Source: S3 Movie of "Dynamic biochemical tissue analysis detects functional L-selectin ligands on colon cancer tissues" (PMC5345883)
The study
The authors flow L-selectin-coated microspheres over thin sections of human colon tissue in a parallel plate flow chamber and record whether the spheres tether, roll or pass by, to test for L-selectin ligands that work under shear flow.

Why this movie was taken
It belongs to the specificity tests. Microspheres (10 µm in diameter, carrying recombinant human L-selectin) are perfused over a colon cancer section with EDTA, which chelates divalent cations such as calcium (5 mM in the matching figure). One panel, greyscale, no fluorescent marker; a related movie is described as phase contrast. 10x objective. The printed clock runs from 00:00 to 00:24, apparently minutes:seconds. No scale bar is visible. Not stated: the cancer type, the wall shear stress, the flow direction in the frame, and whether EDTA is present from the first frame or arrives during the movie.

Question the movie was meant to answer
How do L-selectin microspheres behave on colon cancer tissue when EDTA is used, and does this change during the recording?

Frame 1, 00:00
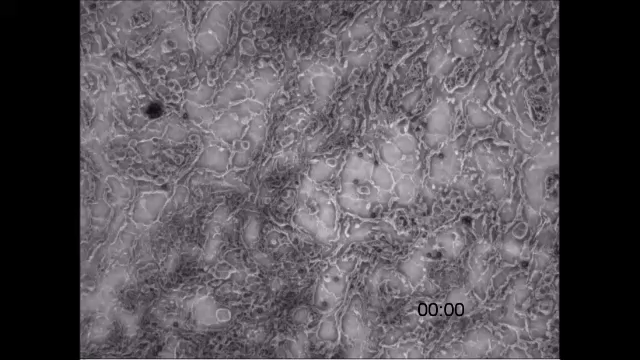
The system is a leukocyte adhesion receptor tested against the glycans of a tumour. L-selectin normally lets circulating leukocytes tether to and roll on vessel walls: its C-type lectin domain, held in its binding shape by calcium, grips sialylated, fucosylated glycans through bonds that form and break quickly. Carcinoma cells can display such glycans on mucins and other glycoproteins, and in other work these ligands have been linked to tumour cell interactions with leukocytes. Here each microsphere stands in for a leukocyte, carrying only L-selectin, so capture would depend on what the section offers under flow. EDTA tests the calcium requirement: without calcium, specific tethering and rolling should fail, while calcium-independent sticking could persist.

The section has the disordered architecture of tumour tissue, with pale rounded compartments, probably gland profiles or mucin-rich areas, separated by fibrous, cell-dense stroma. Its cells are cut and no longer living, so any motion should come from spheres and fluid. Several small, dark round bodies, including a close pair in the lower tissue, are probably microspheres on or near the surface; the larger dark mass may be a clump or debris. One frame cannot show whether they are bound, rolling or passing, nor whether EDTA has already reached them.

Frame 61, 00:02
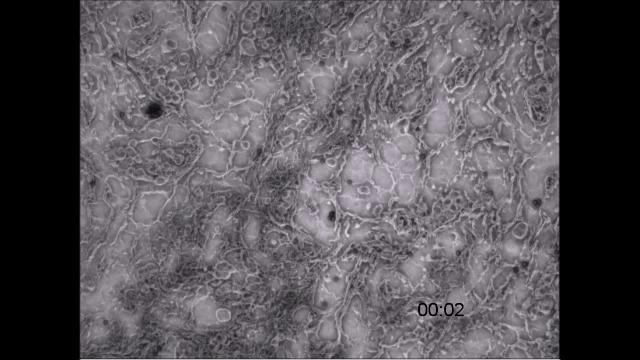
Flow is carrying the microspheres across the section, and a minority are held back. For about the first 1.4 s nothing changes, and most spheres are then displaced at full pace in one step, so the recording was probably held on one image; it does not show flow starting. Afterwards most single spheres cover roughly nine to sixteen diameters in about 0.7 s, and a dark cluster passing below the pale gland-like group covers about twenty-three, while the tissue stays still.

Others lag. A sphere inside that group creeps about one diameter, one in the fibrous stroma on its far side hardly moves, and a clump entering the upstream stroma advances less than three. One sphere of the close pair, and one over glands upstream of the group, stay put for about 0.2 s while their neighbours move, then go. Such creeping and release would suit brief L-selectin bonds breaking and re-forming; rough tissue, nonspecific contact or height in the flow could also contribute. A few lower-tissue spheres and the large dark mass do not move. If the slow motion is selectin-mediated, EDTA has not yet stripped all the calcium.

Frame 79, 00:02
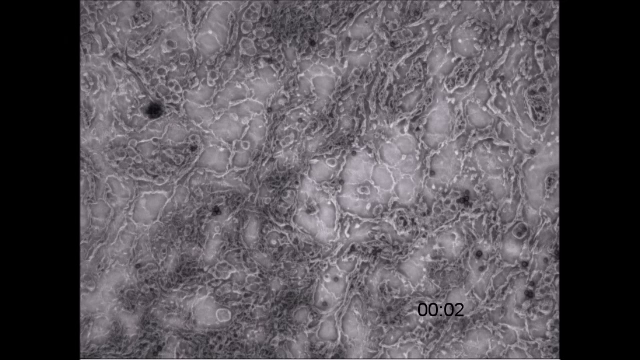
Some spheres are now letting go of the section while others are still held, as weak, short-lived bonds under drag would allow. A clump in the upstream stroma barely moves at first, then speeds up until it keeps pace with the clump leaving the gland-like group. That second clump was already moving, so flow start-up alone cannot explain the delay. Probably its last attachments failed; a clump also catches more drag than a single sphere.

Over the pale gland-like group, one sphere creeps little more than a diameter while another crosses it many times faster, so the same patch does not slow all spheres equally. Contact, height above the tissue or L-selectin coating may differ. Near the upstream edge, a sphere passing beside a fixed one moves on, overtaken by a newly arriving clump, and the fixed one stays. The close pair seen at the start has already gone from its place, so neither of those was firmly stuck. One sphere in the fibrous stroma beyond the pale group stays completely still.

Release fits calcium loss, but also ordinary bond turnover; the persistent slow and stationary spheres leave EDTA's arrival unresolved.

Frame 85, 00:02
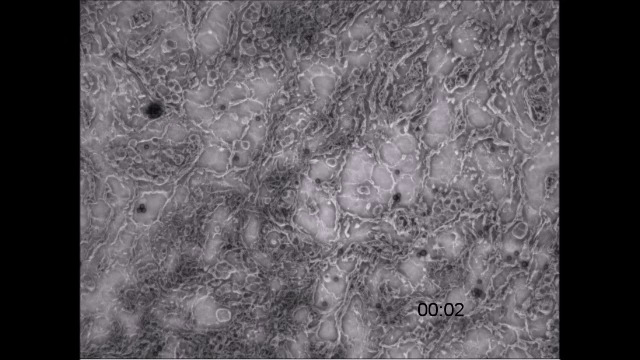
Most microspheres are now carried steadily over the section, which points to fluid transport with little effective L-selectin binding. They travel from about three to twelve diameters, mostly keeping their pace relative to each other. The clump crossing into the pale gland-like group travels about twice as far as a single sphere beside it, probably because it reaches into faster fluid. For these freely moving spheres, the spread of speeds fits height and size better than bond turnover.

One sphere does not fit that reading. The one that crept over the pale group starts this interval slowly, then reaches nearly the normal pace of single spheres, so a weak hold on it has probably failed. Nonspecific contact or a few L-selectin bonds could have caused it.

A few spheres in the lower tissue, and one in the fibrous stroma beyond the pale group, do not move at all, and near the upstream edge others pass close to a fixed one without stopping. Drag alone has not freed these holdouts, so calcium-independent sticking is likely, though surviving selectin bonds remain possible. The general lack of capture fits EDTA already acting, but does not show when it arrived.

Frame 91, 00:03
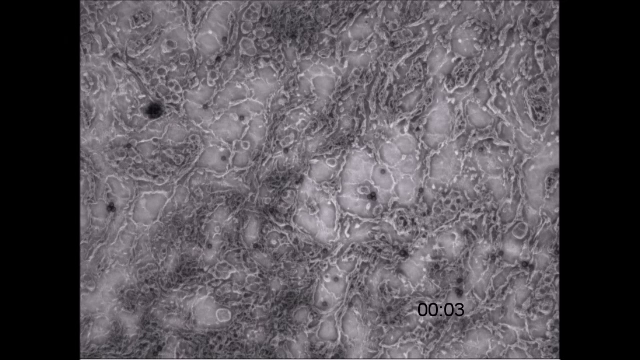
Transport without capture continues: spheres drift over both gland-like areas and stroma at similar, mostly even speeds. Most single spheres advance about two to four diameters in this fraction of a second, and some clumps go further, the three-sphere clump by the far glands furthest. Several clumps change outline as they travel, so they are probably tumbling in the shear rather than being held at one contact point. One small clump in the stroma below the pale group slows midway while its neighbours do not. That could be a brief attachment, but tumbling or rough tissue would do the same, and it does not stop.

The holdouts remain fixed, including two over a pale compartment in the lower tissue. A drifting sphere has just come up against another holdout without visibly displacing it. Since these spheres carry L-selectin but no leukocyte ligand such as PSGL-1, specific sphere-to-sphere capture is unlikely. Overall, this supports blocked selectin binding plus a little nonspecific sticking, though without a calcium-containing comparison here it cannot prove EDTA is the cause.

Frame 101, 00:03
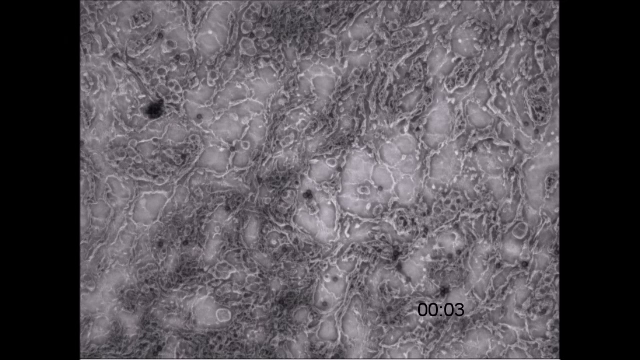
The flow still carries most L-selectin spheres past the tumour glycans, but two clumps and some single spheres are being held back at the tissue surface. Single spheres crossing the pale gland-like group and nearby stroma mostly advance about six to eight diameters, and a clump leaving that group travels more than ten. In contrast, the stromal clump that slowed earlier moves only about two diameters, and another further down advances between two and three, almost stopping midway while spheres nearby pass on.

Over glands upstream of the pale group, a single sphere advances only about one diameter. Another, fixed in the far stroma since the first frame, lets go near the end. Size and height in the flow cannot explain such stops, so I would no longer read the motion as fluid transport only. Snagging on rough tissue, nonspecific sticking or a few surviving selectin bonds are all possible.

The sphere that came up against a holdout has moved on, leaving it in place, which argues against lasting sphere-to-sphere capture. The two holdouts over the lower pale compartment remain fixed. Lectin binding looks weak, but not clearly absent.

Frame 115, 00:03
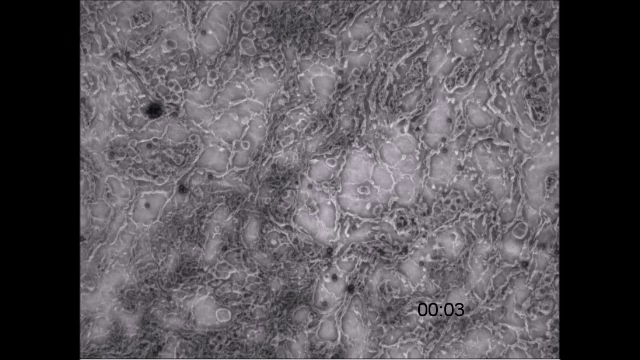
The tissue does not keep the two clumps it was slowing: both are pulled back into the flow. The stromal clump below the pale gland-like group travels roughly eleven sphere diameters. The lower one travels about sixteen, speeding up partway, while a single sphere crossing the pale group keeps an almost even pace over about eleven. Flow alone therefore does not explain the speed-up. More likely, a few weak contacts failed or a snag on rough stroma worked loose, since a clump also catches more drag.

Single spheres are held back as well. One over the glands well upstream of the pale group covers only about three diameters. Another, close to the large dark mass, creeps about one before moving off. These are brief slowings, and I see no sustained rolling.

The clump that had left the pale group goes furthest, about twenty diameters, as expected if it reaches faster fluid. The holdouts over the lower pale compartment remain, even as a drifting body comes up against one of them. Mostly failed L-selectin capture with weak residual contacts, selectin or not, fits best, although EDTA's arrival time remains unknown.

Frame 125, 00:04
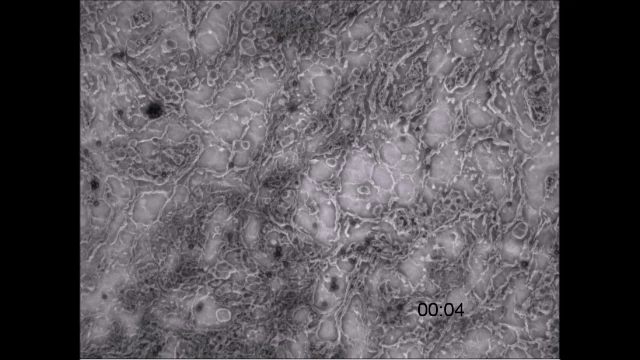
The tumour section is now stopping several spheres, not only slowing them. A clump that came up to the upper holdout over the lower pale compartment covers about two diameters, then stays beside it. Neither holdout shifts, so their attachment withstands both drag and a collision. Because flow presses the clump against a fixed obstacle, physical blocking or nonspecific sphere-to-sphere adhesion could explain that stop.

Single spheres with no such holdout beside them are nearly arrested too. One over the glands well upstream of the pale group advances about one diameter, and one over a pale gland upstream of the large dark mass about two. In the downstream stroma beyond the dark mass, a third slows and stops beside a small dark body, where blocking is also possible. Their unheld neighbours cover about seven to eight diameters, and a clump in the downstream stroma nearly fifteen.

Free passage is still the commoner outcome, but these arrests are true tethering events from moving flow. Rough tissue, nonspecific sticking or L-selectin bonds surviving incomplete calcium removal could cause them; the frames cannot separate these.

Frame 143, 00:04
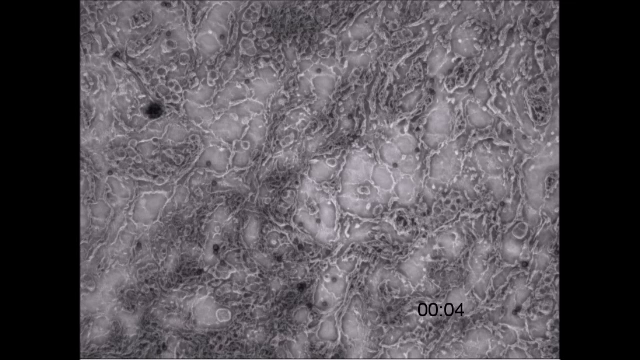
The flow frees the clump that had been stopped by the upper holdout over the lower pale compartment, so that contact was weak and temporary. The clump is nearly still at first, then slides slowly off the holdout and ends about six sphere diameters downstream at close to the pace of other clumps. The holdout stays where it was, as does the one below it, so the contact between the spheres failed before the holdout's attachment to the tissue. This favours physical blocking, with the clump pivoting around an obstacle, although a weak nonspecific contact would look similar.

Elsewhere the tissue itself keeps hold of single spheres. The one stopped in the downstream stroma stays beside its small dark body throughout, and the one over the upstream glands does not move at all, although most spheres cover eight to ten diameters. A third, near the upstream stroma, shifts about one diameter and then stays. These holds outlast the sub-second life known for single L-selectin bonds under flow (PMC6527602), so they need several bonds, nonspecific sticking or a snag. The lectin grip is weak overall, but contact is still being made.

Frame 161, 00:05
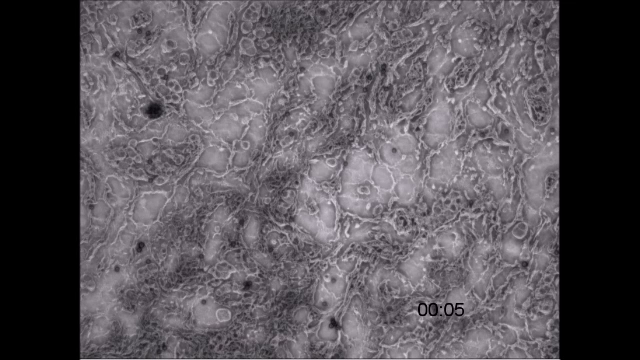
The tissue still holds some spheres briefly while the flow carries most away. The clump freed from the upper holdout moves off through the stroma, then drops to perhaps a quarter of its earlier pace before recovering, covering about nine sphere diameters in all. Nearby spheres do not slow with it, so this is a local contact, probably a second snag or nonspecific touch; a few surviving L-selectin bonds are also possible. (Speed changes shared by all spheres reflect uneven frame timing.)

Two single spheres remain arrested: one in the downstream stroma, and one over the glands well upstream of the pale group. A second sphere drifts up against the latter, overlaps it and passes on without dislodging it, so this hold resists a collision and no visible obstacle explains it. Near the pale group, one sphere creeps three to four diameters while a neighbour goes about twice as far.

A clump entering from the upstream edge crosses more than thirty diameters at a steady pace, so it is probably high in the flow and out of reach of the glycans. Both holdouts over the lower pale compartment stay fixed. Weak, patchy contact amid general transit fits a largely but perhaps not wholly disabled lectin grip.

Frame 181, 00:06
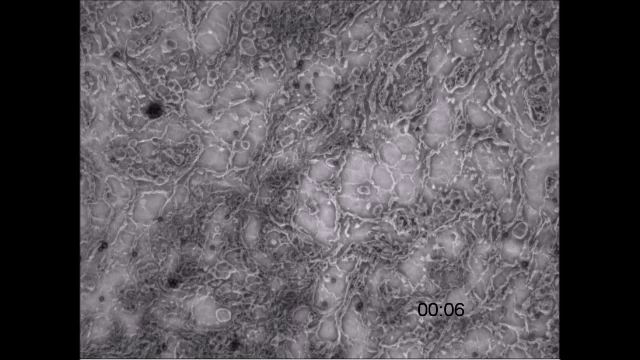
The tissue holds back a two-sphere clump near the downstream edge, then loses it to the flow. The pair barely moves at first while a single sphere just upstream keeps drifting. It then creeps at about half that sphere's pace, turning as it goes. In all it covers about six diameters, against roughly eleven for the single sphere. This stop-and-go looks like a tumbling pair catching on rough stroma or a sticky contact.

Tumbling cannot explain the single spheres that stop in the same interval. One near the upstream edge of the pale group covers about one and a half diameters, and another over the upstream glands about one. The sphere arrested in the downstream stroma still does not move. The one held over the glands well upstream, in contrast, is released after about 1.7 s, as another sphere comes alongside, and moves off. A few L-selectin bonds are therefore as plausible as snags or nonspecific contact.

A clump passing the lower holdout crosses over thirty diameters and leaves without stopping. Both holdouts over the lower pale compartment stay fixed, as does another sphere near the upstream edge. Contacts form and fail, but most spheres pass; EDTA's arrival remains unresolved.

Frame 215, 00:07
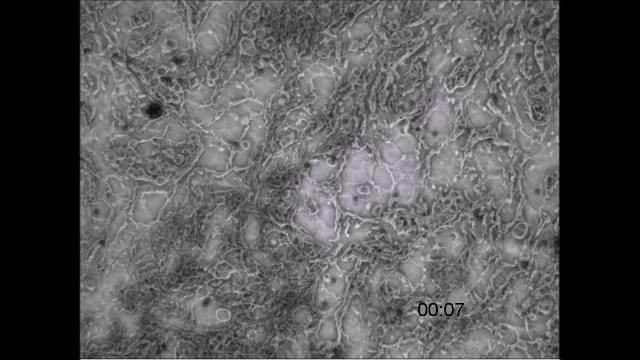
The tumour section releases the single sphere it had held longest since flow was visible, while it slows others. The sphere arrested beside a small dark body in the downstream stroma stays for about 2.7 s in all, then moves off and is carried away. Over the pale gland upstream of the large dark mass, another barely moves at first while the clump and spheres beside it travel about ten diameters, then picks up to roughly two-thirds of their pace. An earlier single sphere was slowed over this same gland, so the site itself, by its height, stickiness or ligands, probably matters. Lone spheres cannot be slowed by a clump's tumbling, so these are short contacts that failed.

Over the near lobe of the pale gland-like group, a sphere creeps about five diameters at a fifth to a quarter of the normal pace, without a clear stop. Closeness to the surface could explain this, though weak rolling is not excluded.

A clump passes the lower holdout and travels about 25 diameters without catching. Both holdouts, and the stuck sphere near the upstream edge, stay fixed. Contact occurs and is lost again, which fits a weakened lectin grip or nonspecific touch.

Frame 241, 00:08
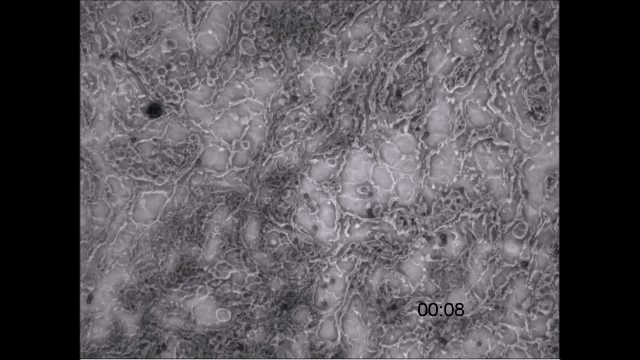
The tumour section holds a single sphere still for most of the interval, then begins to lose it. This sphere, over the pale gland just upstream of the main gland-like group, stays fixed for about a second while clumps travel roughly seventeen diameters. Another sphere passes within about a diameter without dislodging it. Only late in the interval does it shift about one diameter downstream. It had also paused over glands further upstream and moved on before stopping here, so one sphere has gone through two cycles of hold and release. That stop-and-go is what sparse L-selectin bonds would give, though snags on rough tissue or nonspecific contacts could too.

Over the pale group, another sphere creeps about four diameters, slowing beside a small ring-shaped profile; near-surface drag or weak rolling both remain possible. Clumps elsewhere cover about sixteen to twenty diameters with no arrest, while both lower holdouts and the stuck upstream sphere stay put. Holds amid general transit fit a weakened lectin grip, perhaps with some calcium still available.

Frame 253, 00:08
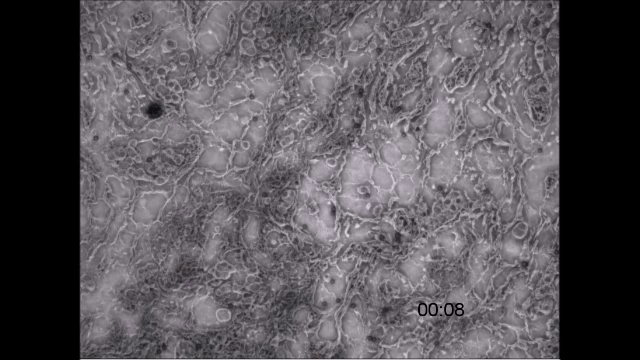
The tumour section fully loses the sphere it had begun to release, but now nearly stops another. The sphere over the pale gland upstream of the main group stays put briefly, then moves about four diameters and ends at close to the pace of nearby clumps. With no further stop visible, its attachment failed without lasting re-tethering, unlike sustained rolling.

In the pale gland-like group, a sphere beside a small ring-shaped profile, probably the one creeping before, shifts only about half a diameter, while a clump just below it crosses roughly seven without stopping. A raised tissue edge, nonspecific contact or a few surviving selectin bonds could hold it. Clumps elsewhere cover about seven to nine diameters.

Both lower holdouts and the stuck upstream sphere remain fixed; two drifting spheres approach the lower holdout but have not reached it. Brief local retention without sustained rolling still fits a largely disabled lectin grip.

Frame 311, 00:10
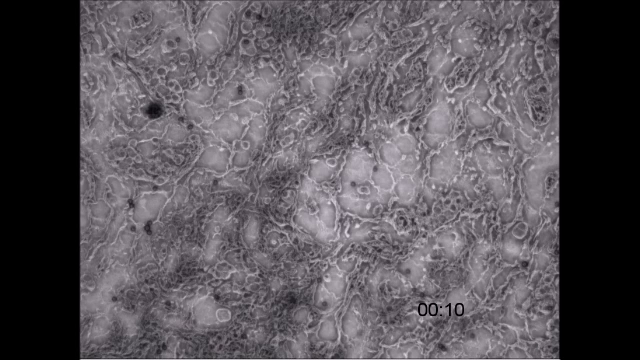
The tumour section loosens one longer-held microsphere and briefly stops others, so even its stronger attachments are reversible. The upper holdout over the lower pale compartment slides by about one diameter, then hops about two more with no sphere touching it, and stops again at the compartment's edge, where it still sits. Drag on a failing attachment therefore moved it rather than a collision, and it was caught again instead of being swept away. The lower holdout and the stuck upstream sphere remain.

The sphere beside the ring-shaped profile lets go: it speeds up to nearly the pace of its neighbours and leaves the pale group without a visible stop. Later another sphere arrives at the same ring and pauses there for about 0.4 s. Repeated holding at one spot favours a local surface property, such as a raised edge or sticky patch, over differences between spheres; a small cluster of ligands with residual L-selectin binding cannot be excluded. Two other single spheres, over stroma and glands, also pause for about 0.4 s and move on.

Most other spheres and clumps pass freely, still fitting a weakened lectin grip.

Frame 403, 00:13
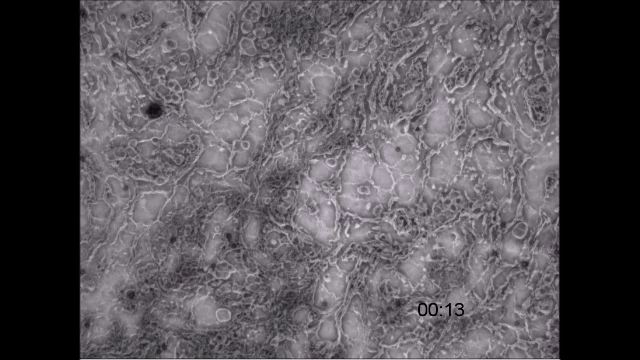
The flow clears most L-selectin spheres off the tumour section, but not all of them. The former upper holdout stays at the edge of its compartment for more than a second, then leaves soon after drifting bodies come alongside. In the far upstream stroma, a dark body in place since the first frame, probably a sphere, shifts when a clump arrives. A body of about two spheres then lodges some six diameters further downstream and is still held about two seconds later. Dislodged spheres can therefore be caught again, by a snag, nonspecific sticking or residual selectin bonds.

Elsewhere retention is scarcer than before. One sphere over the cell-rich gland area below the large dark mass stops for about 0.3 s, then regains much of its companions' pace. The ring-shaped profile ends with no sphere beside it.

The lower holdout and the stuck upstream sphere remain. Turnover around them, with only a few holds among many passing spheres, fits a small nonspecific fraction and increasingly ineffective lectin binding, although EDTA's arrival is still not shown.

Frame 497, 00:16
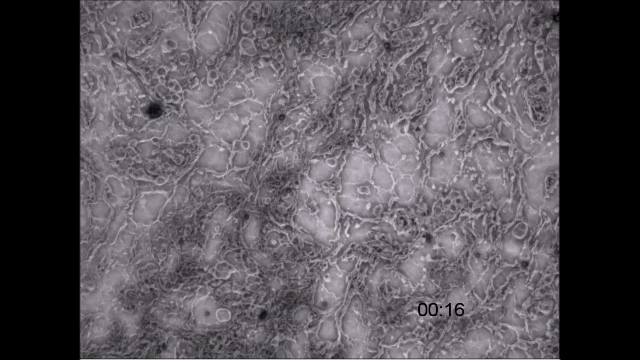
The flow now sweeps L-selectin spheres across the tumour section with no clear new retention. The two-sphere body lodged in the far upstream stroma lets go early in this interval, after about 2.5 s, and drifts more than thirty diameters downstream. No sphere touches it as it goes, so drag on a weak attachment is enough.

Three clumps in different tissue regions all slow to about 55–65% of their pace in the last step, and single spheres keep close to that pace. This shared change comes from frame timing or the flow itself, since bonds would fail at different moments. One clump crosses from the upstream glands to the stroma, about thirty diameters, with no stop of its own.

In the pale group, a sphere appears to pass the ring-shaped profile at nearly clump pace, so this site no longer slows every sphere. A clump passes close to the lower holdout, and a single sphere almost touches the stuck upstream one; neither is caught and neither fixed sphere is dislodged. The small stuck fraction persists without recruiting others, consistent with a disabled lectin grip, though when EDTA took effect remains unresolved.

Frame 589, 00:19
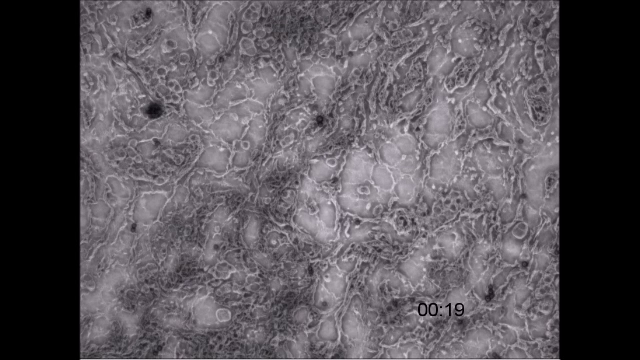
The tumour section still captures nothing new, and most spheres move as cargo of the flow. A clump just below the pale gland-like group crosses about forty-five sphere diameters to the downstream stroma without a stop of its own, and a single sphere passes the ring-shaped profile with no local slowing. When the pace dips and then rises, two clumps and single spheres over different tissue change together and keep nearly the same relative speeds, whereas selectin bonds would break at different moments. A larger clump crosses at more than twice the pace of a two-sphere one, probably because it reaches faster fluid.

A sphere or small clump passes almost touching the stuck upstream sphere, then continues at normal pace without dislodging it. That sphere and the lower holdout remain, so drag is not clearing this small fraction. Its persistence alongside failed capture suggests mainly nonspecific sticking and a disabled lectin grip, although EDTA's arrival remains unseen.

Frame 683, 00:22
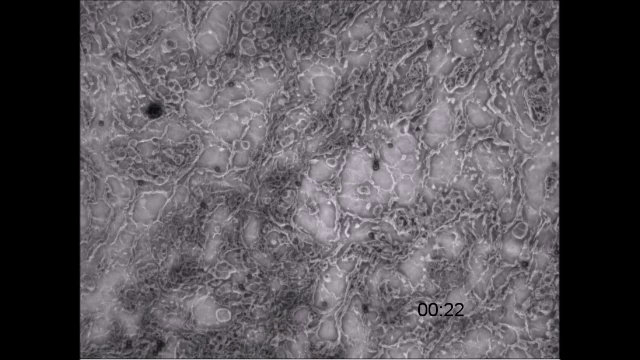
The tumour section captures no new sphere over about three seconds, and loses an old one. A single sphere that had sat in the fibrous stroma beyond the pale gland-like group since the first frame lets go at about 00:21. No other sphere touches it, and it then drifts about thirty diameters without being caught again. An attachment that had withstood some twenty seconds of drag can therefore still fail, as a slowly weakening nonspecific contact or a last few bonds would.

Elsewhere transport is even. One single sphere crosses the pale group and enters the downstream stroma at an almost steady pace, covering nearly thirty diameters; L-selectin rolling would probably look jerkier. Another passes beside the ring-shaped profile without local slowing. Three clumps over different regions slow together to roughly 70–75% of their previous pace; a shared change like this points to frame timing or flow rather than bonds.

A sphere or small clump seems to touch the lower holdout, which is soon alone again and undisplaced. It and the stuck upstream sphere are still held, without recruiting others. This fits a shrinking calcium-independent stuck fraction plus disabled lectin binding, with no abrupt transition in this interval.

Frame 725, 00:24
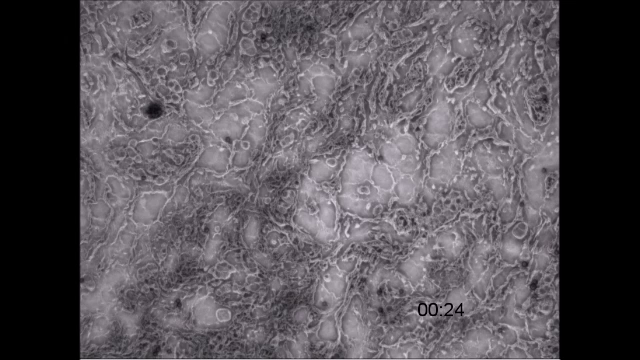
To the end of the recording, flow carries the L-selectin spheres across the tumour section with no clear lasting capture. A clump in the lower tissue passes beside or over the lower holdout and travels about thirty sphere diameters without stopping, leaving the holdout in place. Near the upstream side, a single sphere drifts from the glands into the pale group while two bodies cross the lower stroma. All three roughly double their pace in the last step, a shared change that fits frame timing or flow rather than separate bonds breaking. A clump just below the stuck upstream sphere may be lagging at the very end, but its identity between sightings is uncertain.

The lower holdout and the stuck upstream sphere survive throughout, whereas the other holds proved reversible. Brief stops of single spheres were common in the first ten seconds and have given way to free transit, with no single abrupt switch. This fading fits EDTA removing the calcium that L-selectin's lectin domain needs, perhaps progressively, but loss of weakly stuck spheres or of accessible sticky sites would look similar. Without a calcium-containing comparison here, the cause remains inferred.

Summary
L-selectin's lectin domain needs calcium to grip sialylated, fucosylated glycans through short-lived bonds, which let leukocytes tether and roll under flow. In other work EDTA cuts binding between L-selectin and purified tumour ligands to baseline (PMC4694797). Here, microspheres carrying L-selectin stand in for leukocytes, and a colon cancer section offers its glycans while EDTA chelates calcium. The opening 1.4 s is probably a held image; after it, most single spheres drift at about 18 diameters per second. Until about 00:10 many are nonetheless slowed or stopped for a fraction of a second to nearly three seconds, some with no visible obstacle, and one sphere stops at two sites in turn. A two-sphere body lodged in the upstream stroma lets go just before 00:14. From about 00:16 I found no new stop. A sphere held since the start left at about 00:21; a lower holdout and one upstream sphere stayed fixed throughout. The system moves from weak, reversible contact to almost free transport.

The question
With EDTA, most L-selectin microspheres pass over the cancer tissue without lasting tethering or sustained rolling, and this does change. Between 00:01 and 00:10 roughly four in ten tracked single spheres had at least one clearly slow stretch; among spheres appearing after about 00:16 none did, although the drift speed was much the same. The fall is gradual, so it may show EDTA taking effect during the recording, but weakly stuck spheres or sticky sites being cleared would look alike. In the paper's companion movies, on other sections, a tracked L-selectin sphere rolls at only about one diameter per second, and spheres carrying control antibody show almost no stops longer than 0.4 s. The early stops here therefore exceed that control and could include residual selectin bonds. The movie answers partly: without a calcium-containing run on this section, it cannot prove that calcium removal caused the change.

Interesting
1. The longest attachments all date from the first frame: two last throughout, others about 10 or 21 s. Those that formed under flow lasted under three seconds. Spheres may settle and stick without selectin before flow begins. Fairly sure of the durations, less of the cause. Test: vary settling time and compare control-protein spheres, with and without EDTA.

2. Spheres were slowed repeatedly beside one ring-shaped profile in the pale gland-like group, and twice over one pale gland near the dark mass, but later ones passed the ring freely (00:16–00:22). A raised edge should keep working, so a sticky or ligand-rich patch that lost its grip is possible. Low confidence. Test: map surface height, stain for selectin-ligand glycans, and repeat with sialidase and control spheres.

3. Clumps of spheres persist with EDTA and often outpace single spheres, some about fourfold. Calcium-independent aggregation is likely, and their size probably reaches faster flow. Fairly sure of the clumps, less of the cause. Test: count clumps before perfusion with different coatings, calcium and detergent, then track speed against clump size and height.

